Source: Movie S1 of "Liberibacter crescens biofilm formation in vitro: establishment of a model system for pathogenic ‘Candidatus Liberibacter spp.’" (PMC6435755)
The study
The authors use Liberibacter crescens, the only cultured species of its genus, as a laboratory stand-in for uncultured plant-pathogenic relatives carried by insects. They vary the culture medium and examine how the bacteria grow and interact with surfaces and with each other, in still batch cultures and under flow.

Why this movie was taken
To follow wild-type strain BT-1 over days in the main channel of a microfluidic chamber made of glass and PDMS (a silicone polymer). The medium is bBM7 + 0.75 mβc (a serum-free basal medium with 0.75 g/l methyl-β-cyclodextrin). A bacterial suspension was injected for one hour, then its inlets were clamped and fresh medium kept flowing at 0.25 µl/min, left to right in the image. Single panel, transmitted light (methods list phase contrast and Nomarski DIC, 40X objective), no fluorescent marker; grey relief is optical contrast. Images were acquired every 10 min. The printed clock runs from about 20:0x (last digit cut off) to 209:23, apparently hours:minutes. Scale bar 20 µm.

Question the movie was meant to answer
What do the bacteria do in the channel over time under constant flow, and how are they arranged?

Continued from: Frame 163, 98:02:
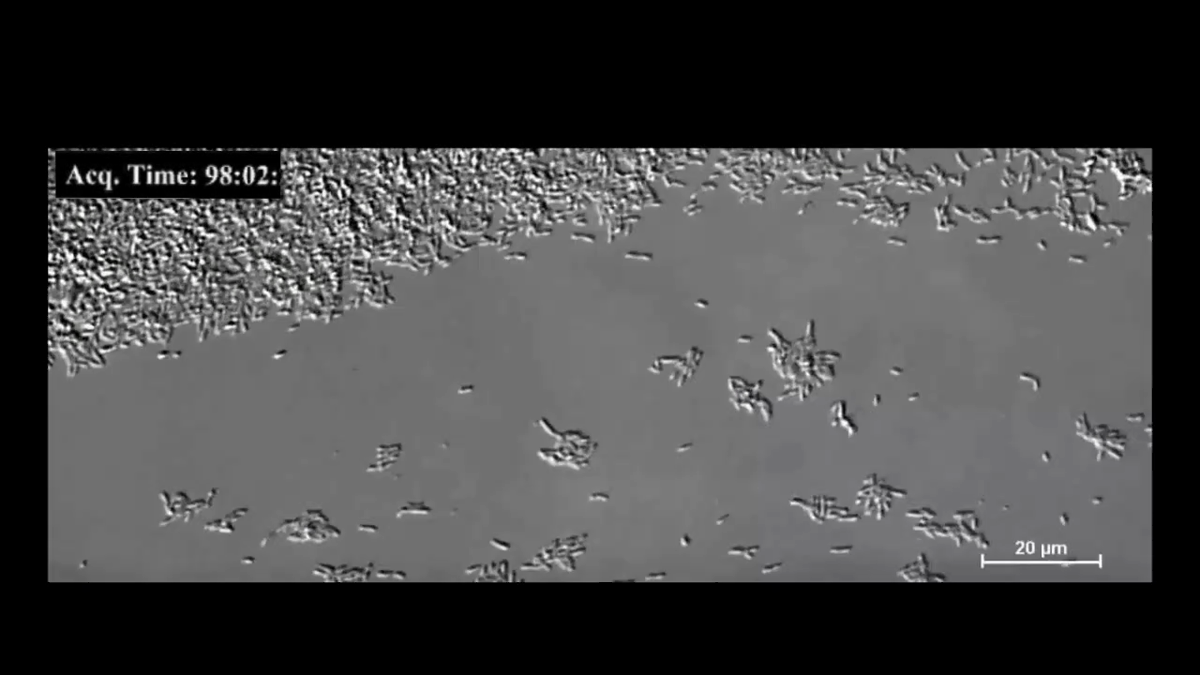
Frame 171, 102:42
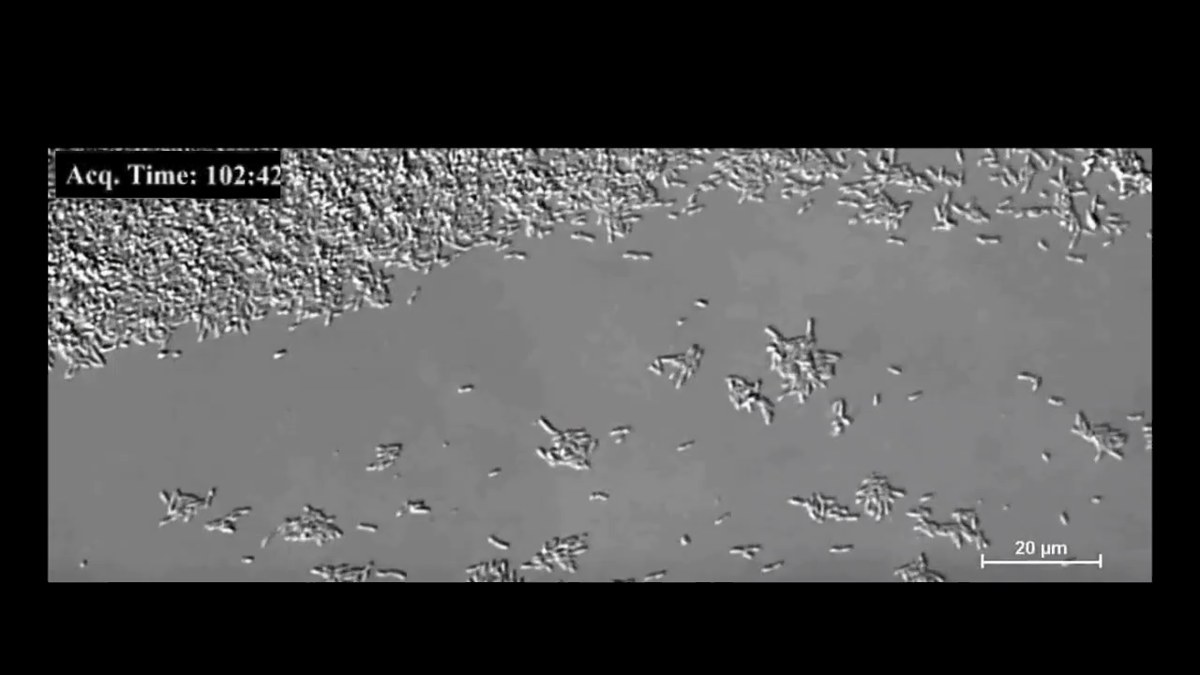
Attached L. crescens cells are exchanging with the stream while most of the population stays anchored. The single rod just upstream of the mid-channel star, still present at 99:42, is gone by 100:22, so some isolated cells hold only reversibly. A very short cell in the open lane also shifts in steps: from about 99 h it lies progressively farther downstream, some 24 µm in all by 102:42, drifting across the flow as well. Repeated release and recapture, or crawling along the surface, would give such a path.

Gains come in steps. A rod settles on bare surface by 99:42, and a little group of rods appears just downstream of the mid-channel fan between 101:02 and 102:12. It is far too quick for growth there, so it was probably captured already joined. In the same interval a flat group near the lower edge loses length. That group or the adjacent fan could have shed these rods, but no transit was seen. Another rod has settled toward the downstream edge by 102:42.

The fork below the star becomes more compact, probably as daughters pivot. The wedge's margin and the pair outside it barely change, except for a faint rod beside the front, so growth within the dense population still produces little outward spread.

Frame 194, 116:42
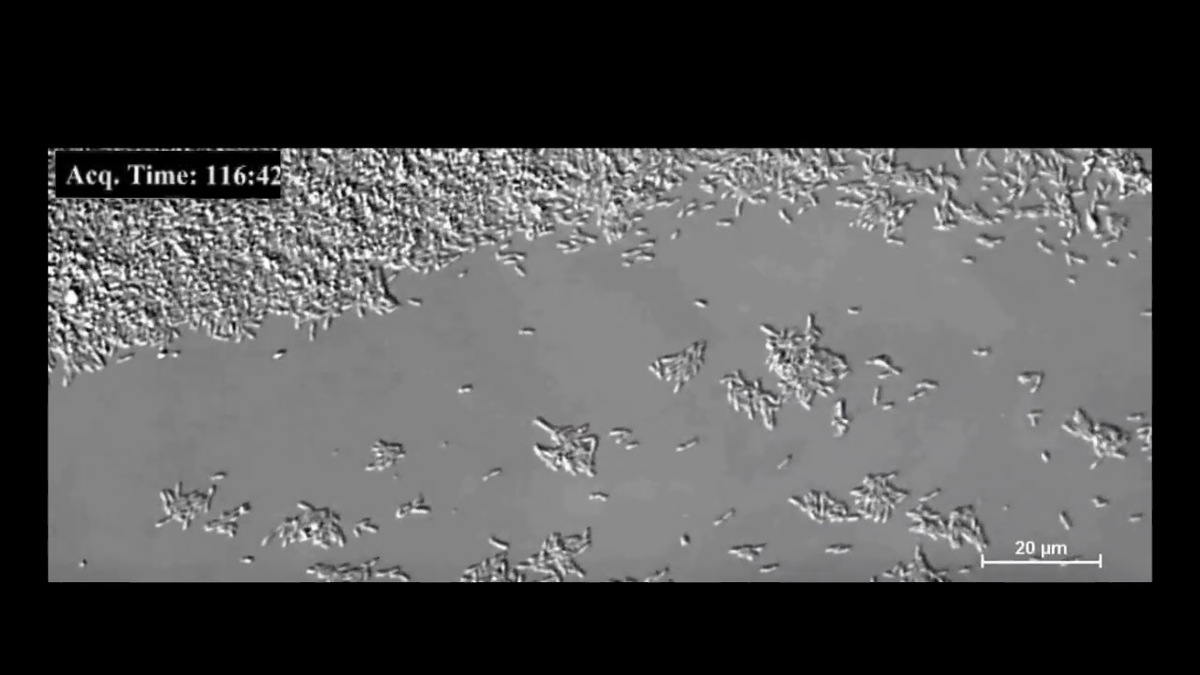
L. crescens founders that were single rods or pairs are now becoming small groups of their own, while older clusters keep filling in. Over 14 hours the fork beside the mid-channel star broadens into a fan of nearly parallel rods, and the star widens. Just downstream, lone rods become V-shaped or side-by-side pairs, but several of these gains are abrupt: a second rod lies beside one of them within an hour, and beside another by about 105 h, and a third rod lengthens suddenly between 108:52 and 110:02. Growth is too slow for that, so these groups are seeded largely by capture.

One loose rod appears to travel. The small cell already shifting along the lane lies steadily farther downstream until about 111 h, roughly 40 µm on, and then lies farther upstream from frame to frame, about 12 µm between 114:12 and 116:42. Drag cannot carry a cell against the flow. BT-1 is known to twitch on agar by means of Tad pili (PMC8513845), so crawling is a reasonable guess, though following one cell at half-hour intervals is an inference.

At the wedge margin, a comb of rods gains members pointing across the flow, suggesting that crowding can outweigh drag in setting orientation. The front still advances only a cell length or less. The upstream pair remains unchanged, though another rod settles beside it by 112:22. A bright spot strengthening inside the wedge could be cells lifting out of the surface layer, or trapped material; focus prevents a choice.

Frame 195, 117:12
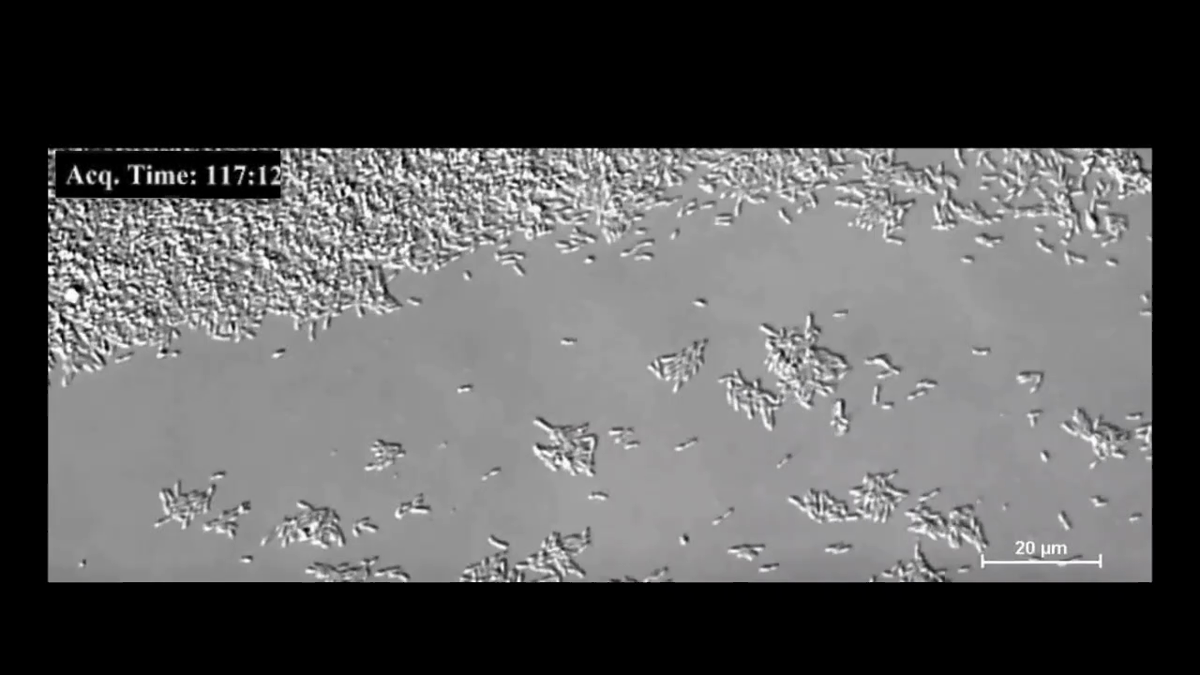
Most L. crescens cells stay anchored over this half hour, while a few lone rods on bare surface change places. A single rod between the wedge and the mid-channel fan is gone, and a similar rod now lies about 7 µm downstream. It had been lying farther downstream in step after step for the past two to three hours, so one loose cell moving along the surface is more likely than unrelated loss and capture.

Just above the mid-channel star, the lone rod now lies about 2 µm farther upstream, continuing its retreat against the flow. A swing about one pole might explain this step alone, but not the 12 µm covered since 114:12. Surface crawling, such as the Tad-pilus twitching known in this strain on agar (PMC8513845), fits better, although no pilus is visible here.

The stars, fans, wedge-edge comb and outlying pair hold their places, which again suggests that cells with neighbours are held more firmly than some isolated ones. The wedge's bright spot persists unchanged, so it is not a passing particle. Growth is not resolvable over so short a time.

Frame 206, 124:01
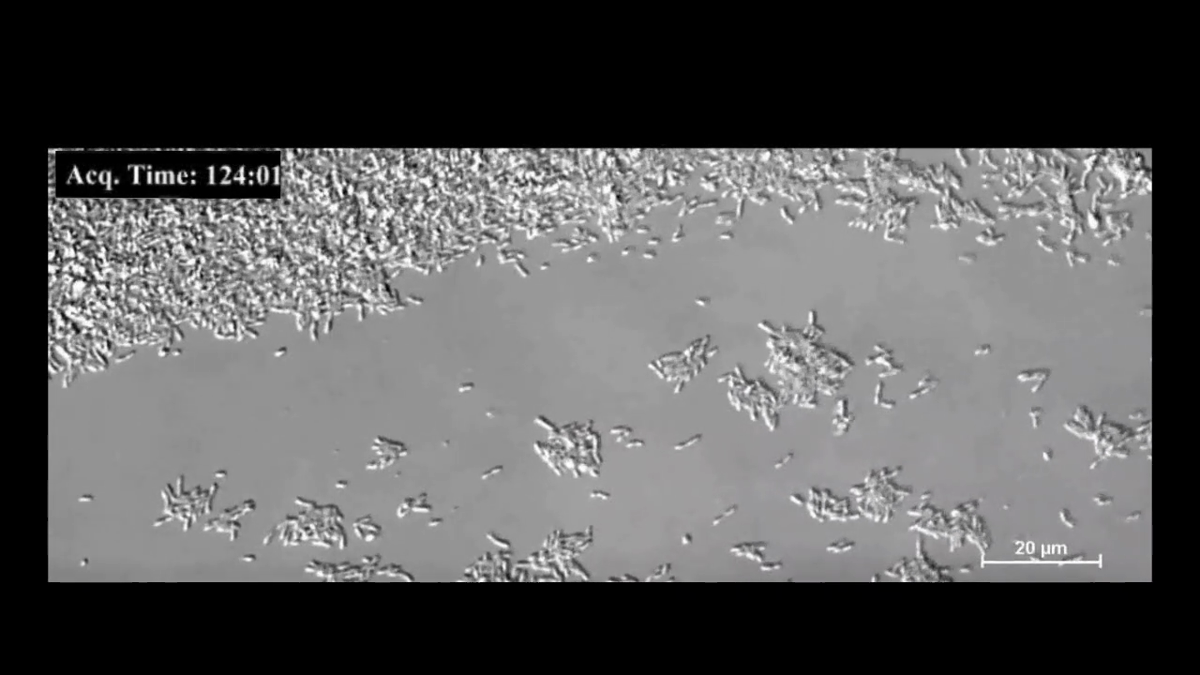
A loose L. crescens cell travels along this surface in steps, while its anchored neighbours stay put. The single rod that had shifted at 117:12 lies about 7 µm farther downstream at 118:22 and beside the mid-channel fan at 119:42, some 20 µm from where it was two and a half hours earlier. Its path also weaves across the flow by several micrometres, first toward the lower edge and then back toward the wedge, which pure carriage by the stream would not produce. Repeated release and recapture with some crawling of its own is the likeliest account. A second loose rod also lies between the fan and the star by 119:42. By 120:52 neither is on bare surface and the fan has gained an oblique arm, so one of them probably joined it, though internal slippage would also fit.

Elsewhere, the rod that had been moving upstream above the star shifts a few micrometres back downstream and is gone by 118:22, and a new one settles on bare surface near the upstream lower edge by 122:51. The V-shaped group downstream of the star becomes fuller, through capture or division. The wedge's margin and outlying pair hold; its interior's finer texture and fainter bright spot probably reflect focus drift rather than new cells.

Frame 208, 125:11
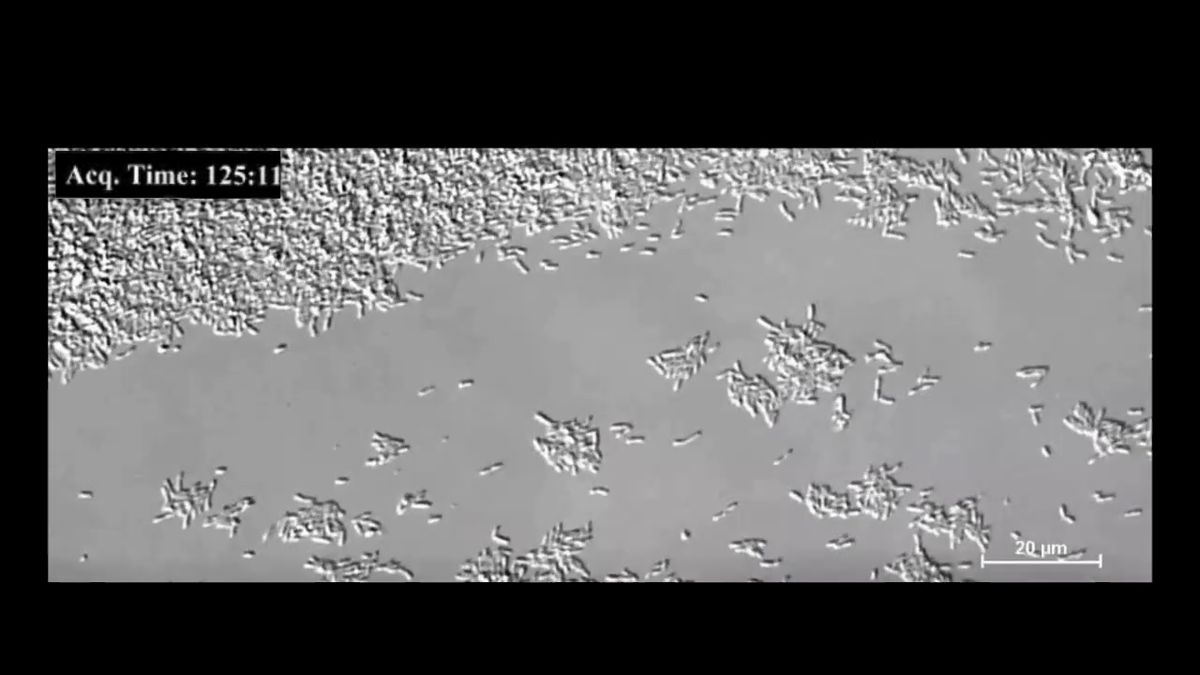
Over these 70 minutes the *L. crescens* population is largely static, and the clearest change is turnover among its loosely held cells. A single rod now lies on bare surface between the wedge and the mid-channel clusters, just upstream of a lone rod that has not moved. A fainter rod-like object just downstream of that resident has vanished. Drag alone would not carry a cell about 10 µm upstream. An arrival and an unrelated loss are one reading, but a rod elsewhere in this lane crept upstream by about 5 µm in half an hour, so one cell crawling back is not excluded. The faint object could also have been a cell lifting off the surface, or debris.

At a cluster by the lower edge, a projecting rod now stands more steeply. It probably pivoted about a held end, which suggests that some contacts act as hinges.

The stars, fans and wedge margin otherwise match rod for rod, and growth is not resolvable over so short a time. The wedge's coarser texture is probably refocusing, with no sign of new cells.

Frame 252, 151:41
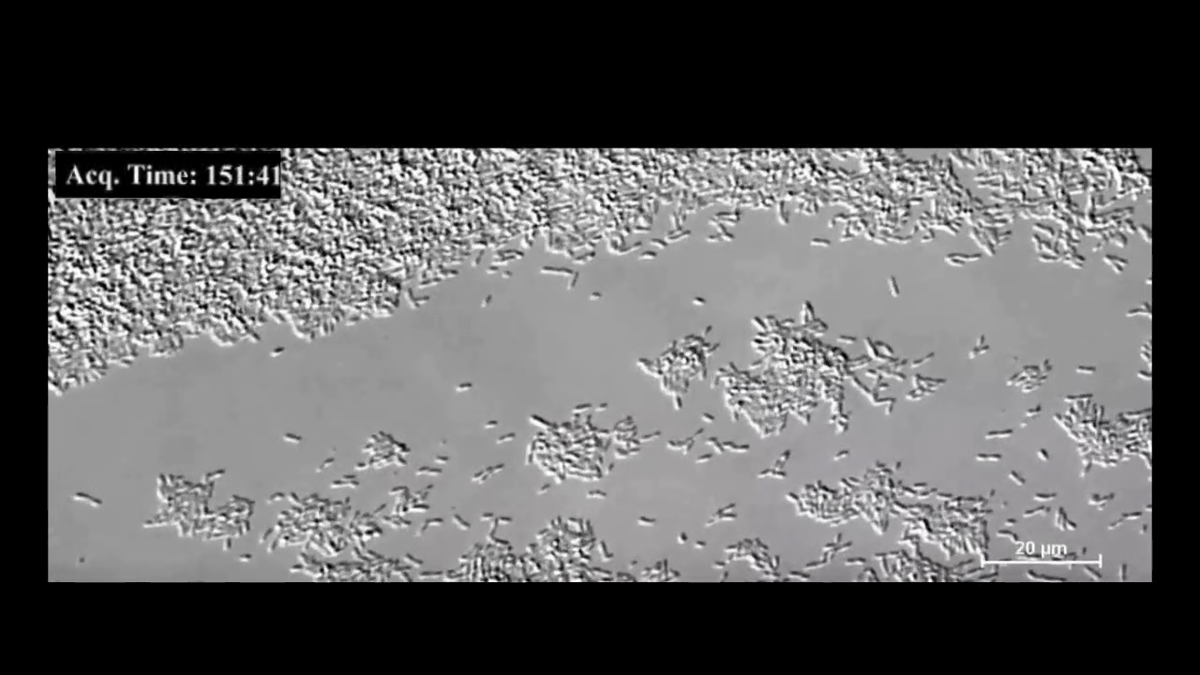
*L. crescens* microcolonies that began as separate founders are now merging. Over about 26 hours the area covered in mid-channel grows by about half, and the mid-channel star and the fan beside it fill their gap and are one mass by about 147 h; the two clusters near the downstream lower edge, and the upstream star with its neighbour, join in the same way. The gaps close gradually from both sides, which favours division in place, though newly caught rods add to the edges, notably on the downstream side of the star.

The wedge now does advance locally, by about a cell width or two. Its comb packs into a dense lobe, and its margin reaches the outlying pair by about 142 h, absorbing cells that seemed not to grow. A lone rod farther along remains unchanged, so non-growing cells may join the mat simply by being overtaken.

More single rods occupy bare surface, mostly downstream, as expected if larger colonies shed more cells. Capture remains reversible: a rod touching a resident near 134 h is gone by 138 h.

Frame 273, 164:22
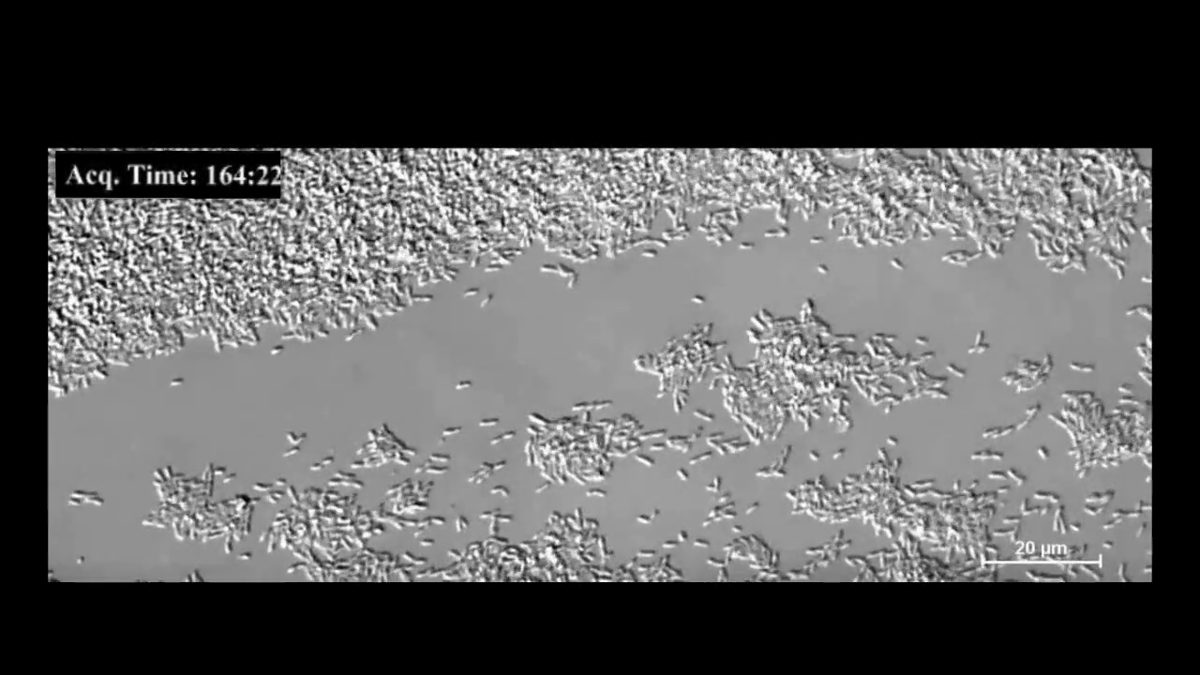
*L. crescens* microcolonies keep filling in and joining as daughters stay attached and others are caught. Over about 13 hours mid-channel cover rises by about a quarter, and the fan just upstream of the merged mid-channel colony closes most of its gap. The loose rods on that colony's downstream side also thicken into a continuous part of it, and the colony near the star extends a broken trail of rods toward it.

Some founders change in steps. The single rod near the upstream lower edge, already long, keeps its overall outline until about 162 h, then by 164:22 is a side-by-side group. Its daughters probably separated and slid together, though a captured rod would look similar.

Loosely held cells keep moving and exchanging. A rod standing across the flow above the mid-channel colony holds that pose for some hours, then by about 154:45 lies 6 µm downstream and turned along the flow, and by 156:01 it has left: it seems to have let go, swung round with the stream, caught briefly and gone. A rod below the wedge margin is present by 158:21 and stays.

The wedge fills notches between its marginal lobes but barely advances, and the lone rod just outside still looks unchanged.

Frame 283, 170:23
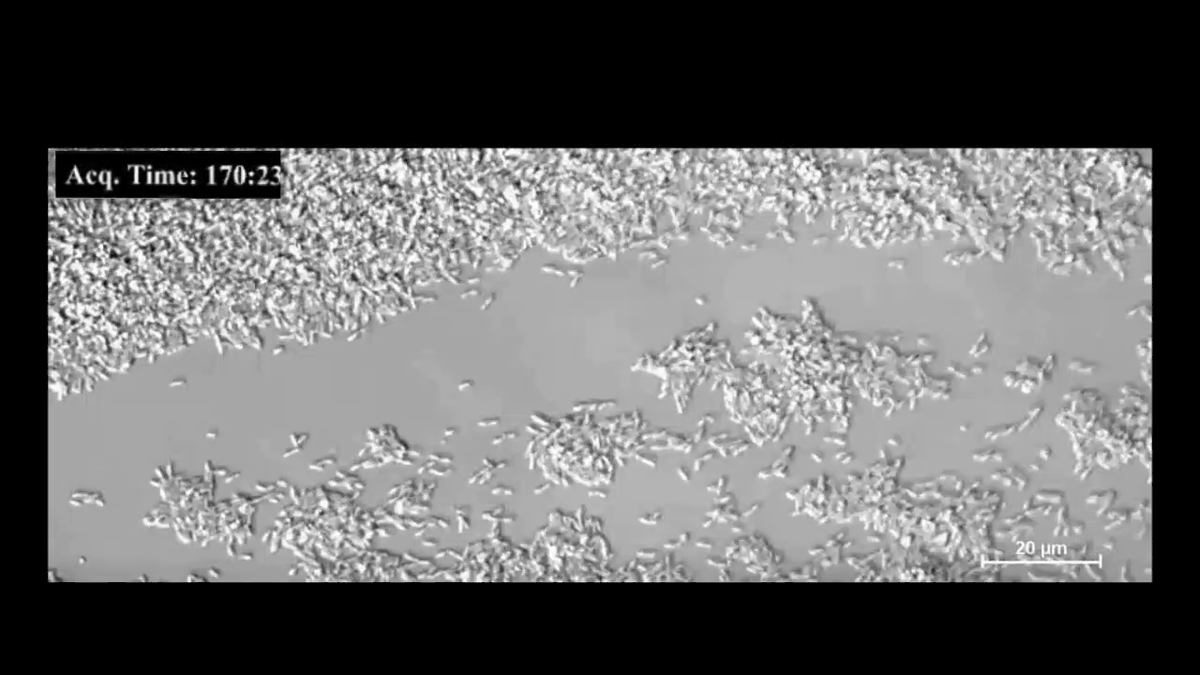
*L. crescens* mostly holds its arrangement over these six hours, with mid-channel cover rising by only about 7%, so growth adds little that can be resolved. The splayed rods along the wedge margin match one to one, and the old lone rod just outside it still neither lengthens nor moves. The merged mid-channel colony and the clusters near the lower edge also keep their outlines.

Loosely held cells still exchange with the stream. A single rod in the lane above the mid-channel colony is lost by about 167 h, and its neighbour, which had lain obliquely, swings into line with the flow between 168:03 and 168:33, as a rod held near one point would. A very short object settles upstream of the small lower fan by 169:13 and remains. It could be a rod held by one pole and seen nearly end-on, or debris. That fan looks more compact after about 167 h, probably because rods pivoted inward or one was shed.

The colonies' brighter, blurrier texture at 170:23 comes with a sudden focus or illumination change, so it is not evidence of thickening.

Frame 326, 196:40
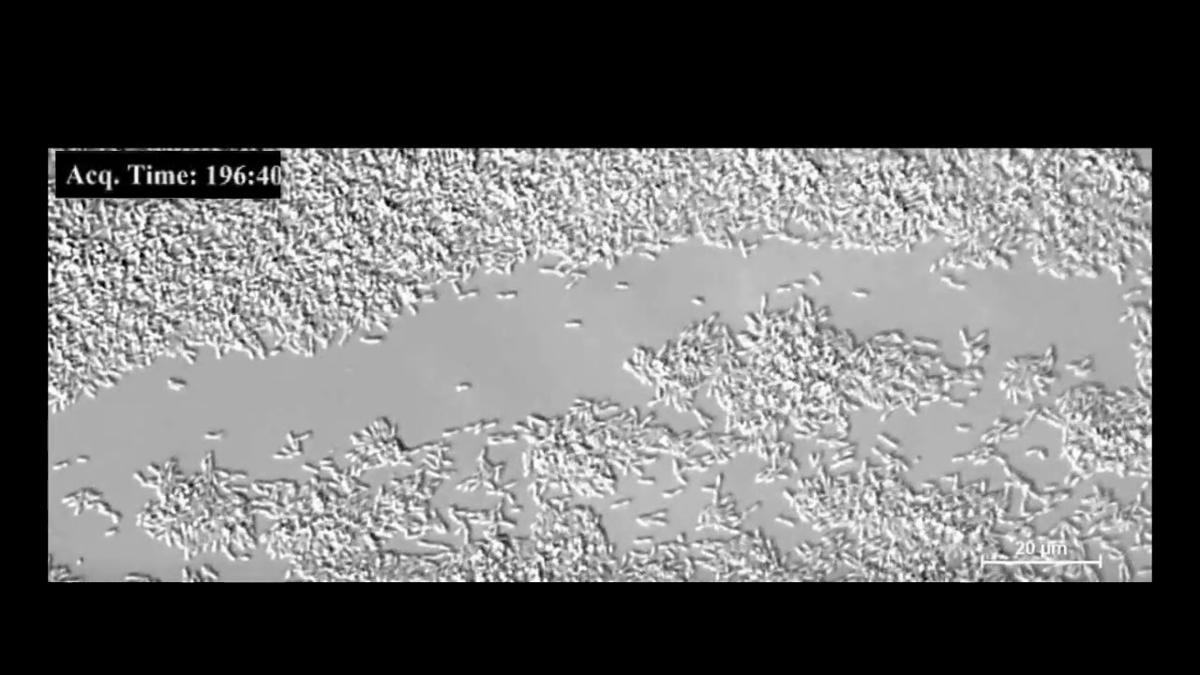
*L. crescens* colonies are knitting into a nearly continuous patchwork over these 26 hours, as mid-channel cover rises by about a third. The upstream fan now joins the merged mid-channel colony, and clusters toward the lower edge close many of the gaps between them. The gradual infilling fits attached daughters wedging outward, with captured rods helping to bridge gaps.

The lone rod that settled in the lane below the upstream wedge margin at about 158 h lengthens by about half up to roughly 184 h, then bends and becomes a compact side-by-side pair. It probably divided and its daughters folded together, about a day after landing, so a newly caught cell can grow on its own. The older rod close to the margin behaves differently: it does not lengthen and is simply overtaken by the wedge by about 187 h. Another isolated rod farther along also still barely changes. The parallel pair at the upstream lower edge splays into a small branched group.

New rods settle in the open lane and above the mid-channel colony, many roughly flow-aligned. The wedge advances only locally, leaving that lane open.

